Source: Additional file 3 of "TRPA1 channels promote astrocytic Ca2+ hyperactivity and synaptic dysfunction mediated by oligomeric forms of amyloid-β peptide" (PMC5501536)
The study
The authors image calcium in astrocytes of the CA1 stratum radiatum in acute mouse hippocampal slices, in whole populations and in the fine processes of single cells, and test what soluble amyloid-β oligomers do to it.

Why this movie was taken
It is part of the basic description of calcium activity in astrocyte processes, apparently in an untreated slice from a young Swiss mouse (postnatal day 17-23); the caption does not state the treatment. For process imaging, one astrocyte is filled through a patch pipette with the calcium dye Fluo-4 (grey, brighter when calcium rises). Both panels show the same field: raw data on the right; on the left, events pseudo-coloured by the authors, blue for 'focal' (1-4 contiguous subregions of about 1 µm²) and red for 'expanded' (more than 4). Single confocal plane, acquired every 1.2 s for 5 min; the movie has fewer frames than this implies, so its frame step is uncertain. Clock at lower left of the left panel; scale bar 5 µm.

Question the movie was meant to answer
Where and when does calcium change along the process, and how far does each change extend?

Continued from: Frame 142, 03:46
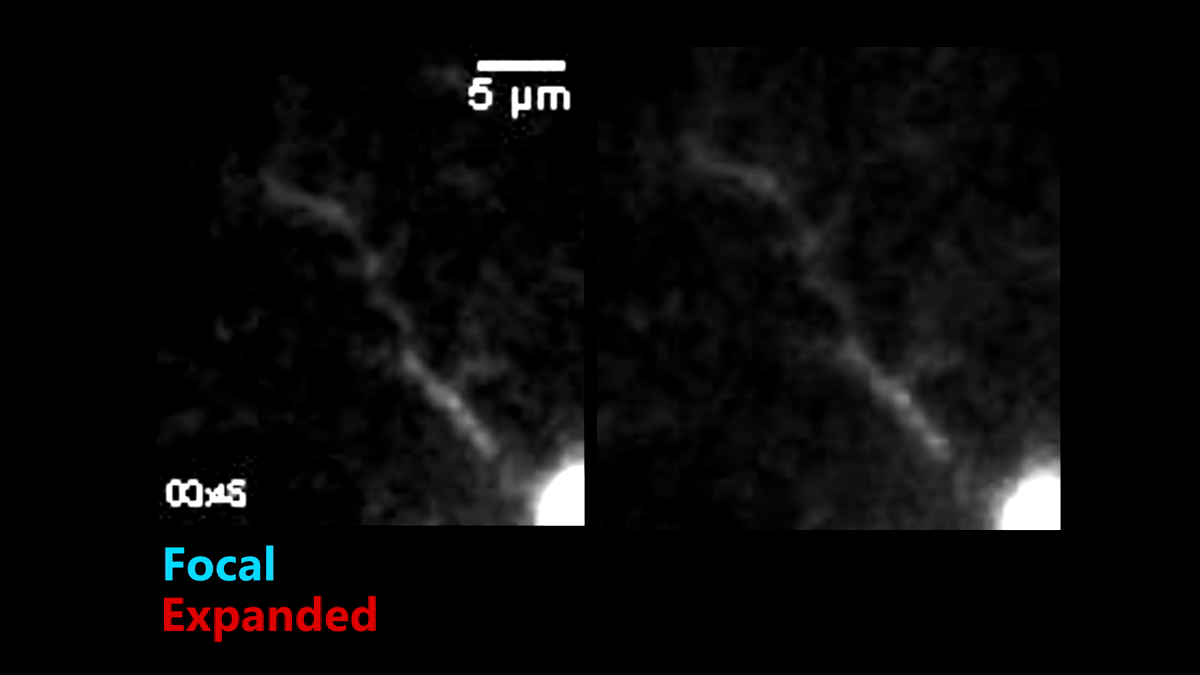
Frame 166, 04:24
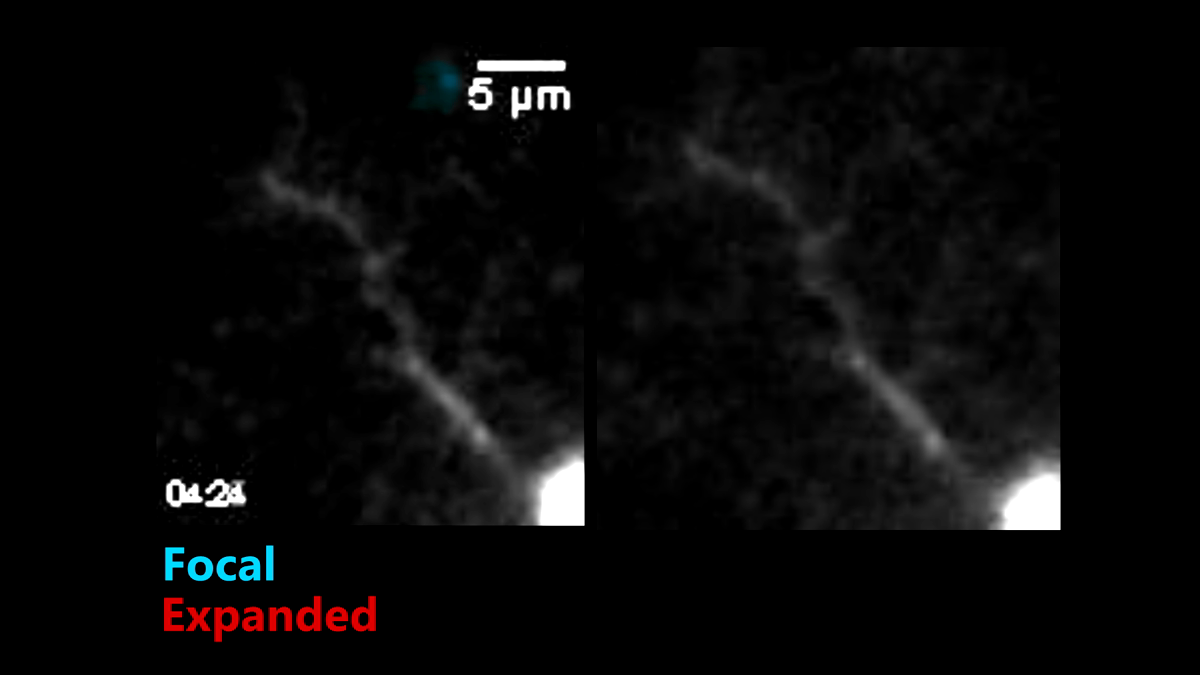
The astrocyte's calcium activity now repeats mainly at one small distal site. A focal event 2-3 µm across, about 11 µm beyond the fork, is marked from 03:50 to 03:54, from 04:06 to 04:08, from 04:11 to 04:14 and again from 04:21 to 04:24. It is the same place that fired at 02:18 and 02:45, so this is probably a store cluster or membrane patch that reactivates easily, perhaps driven by a nearby synapse. Onsets about 5 to 16 s apart do not establish a rhythm. The site lies outside the field shown as raw data, so its rise cannot be checked there.

At 04:02 two other focal events are marked for a single frame, about 9 µm apart: one in the fine continuation beyond the distal limb's bend, the other at the end of the fork's other limb, where events have recurred. Their coincidence could be chance, shared input or a detection effect, because raw Fluo-4 barely rises at either. The fork carries no mark, so a wave passing through it is unlikely.

The shaft near the soma brightens unmarked around 03:50 and again near 04:20. The soma's bright outline also grows around 03:50 and shortly before the second rise, so focus may contribute as well as calcium.

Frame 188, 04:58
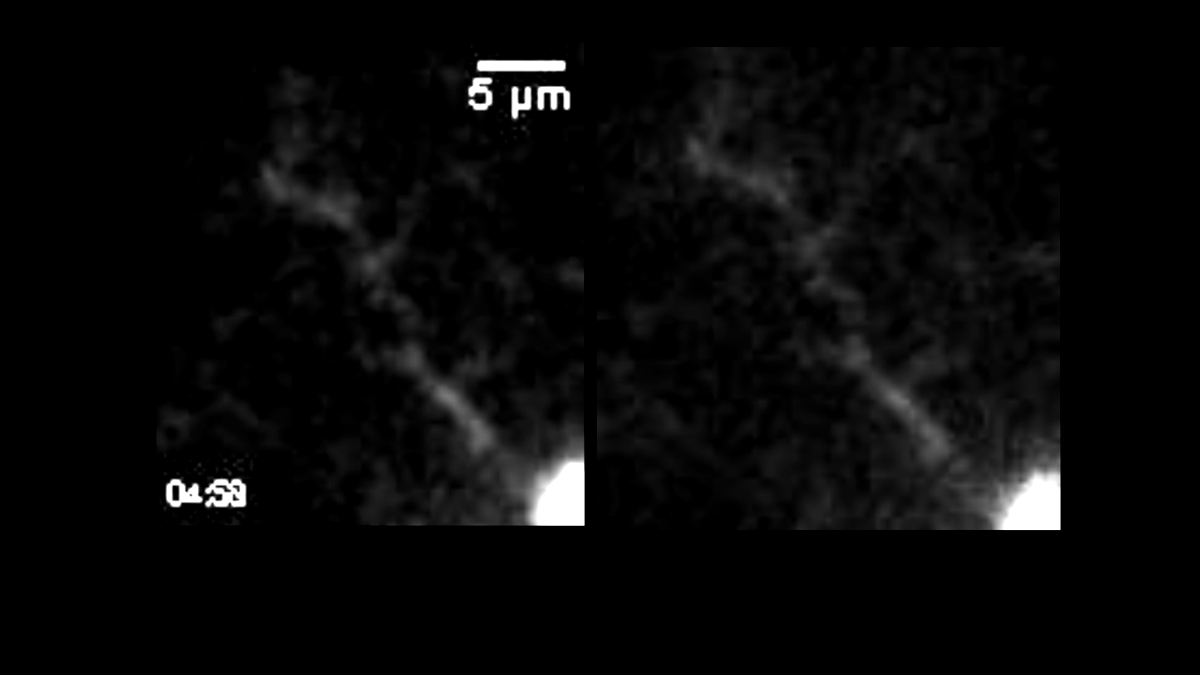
The astrocyte's marked activity stops: the far distal site stays active through 04:27, drops below detection by about 04:30, and no event is marked anywhere from then on. At 04:58 the authors' event legend is also gone, so a missing mark there says less. The site does not fire again in nearly half a minute, longer than the gaps between its last few bouts, so it has no fixed rhythm. Irregular synaptic input or chance store opening fits better.

The cell is not fully at rest. From about 04:30 raw Fluo-4 in the distal limb climbs by roughly a fifth, and its outer continuation and the haze beside it by about half, while the shaft near the soma dims. This is the territory of the earlier broad rise, so a weak third rise below detection is possible; a tilt or focus change could also favour this end of the process. At 04:58 the shaft below the fork looks broken, more likely from noise or focus than a local fall in calcium.

Across the recording, the process mostly signals in small territories, several of which reactivate. Its long expanded rise in the distal limb did pass the fork in raw Fluo-4, but weakened quickly and died out within about 5 µm of shaft.

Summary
An astrocyte process can raise calcium locally through IP3-receptor release from stores or entry across the membrane, while pumps, buffers and diffusion limit the rise. Here one Fluo-4-filled process mostly behaved as a set of small territories. Focal rises, usually lasting seconds, appeared in or near distal branchlets (00:13-00:49), on the shaft near the soma (00:54-01:12), in the fork's limbs (01:17-01:22) and at the fork (01:39). After focal events at 01:50 and 01:52, about 10 µm of the distal limb became active by 02:04. The rise began beyond the limb's outer bend, moved inward at roughly 2 µm/s, peaked near 02:11 at more than three times rest and stayed marked to just before 02:57. It weakly raised the fork and a few micrometres of shaft. Separate rises came and went meanwhile, including an expanded neuropil site that fired twice (02:19, 02:29), another at the field edge (02:54) and a focal one at the fork (02:46). The same limb territory then rose again, peaking near 03:18, although only a small stretch was marked (03:12, 03:25). A site at the end of the other limb fired six times between 00:39 and 04:02, and a far site six times between 02:18 and 04:27. No event was marked from 04:30. The trigger was never visible. In other work, TRPA1 entry and mitochondrial release also drive such local events (PMC8533159).

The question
The movie answers this partly. It shows well that calcium changes at scattered, often reused sites, with marks mostly 1-5 µm long and a few expanded territories of about 5-10 µm. The clearest evidence is 02:04 to 02:33, when raw Fluo-4 triples in the limb, rises by about half at the fork and fades out within about 5 µm down the shaft. Marked limits are less secure than raw ones. The limb's outline stays fixed while its signal spreads and shrinks, a second broad rise was marked only as focal, several focal events do not lift raw Fluo-4, and some lie outside the raw field or are cut by its edge. One plane misses branchlets.

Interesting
1. The limb's long rise travelled outside-in and lost strength past the fork. Dilution into the thicker shaft or less excitable stores could do this. In other work, astrocyte signals move from distal processes to the soma under arousal (PMC11089000), and a surge through the cell needs about 23% of the arbor active (PMC11649242), so a single limb may simply be too little. The weakening is fairly sure; the cause is not. Test: uncage IP3 in one limb, then in several, during fast volumetric imaging.

2. The stretch marked as focal at 03:12 and 03:25 sat inside a broad second rise of the whole limb. 'Focal' and 'expanded' may therefore be separated partly by detection. Fairly sure of the raw rise, because limb, continuation and haze brightened together while the shaft did not. Test: reanalyse raw traces region by region with a fixed early baseline.

3. The limb's core was steady for two minutes, then stayed about 60-90% brighter to the end after its long rise, while the shaft near the soma gained much less. A step at the event fits a reset of resting calcium better than gradual dye filling, but a lasting focus change is possible. Moderate to low confidence. Test: co-load a calcium-insensitive dye and follow the ratio before and after expanded events.

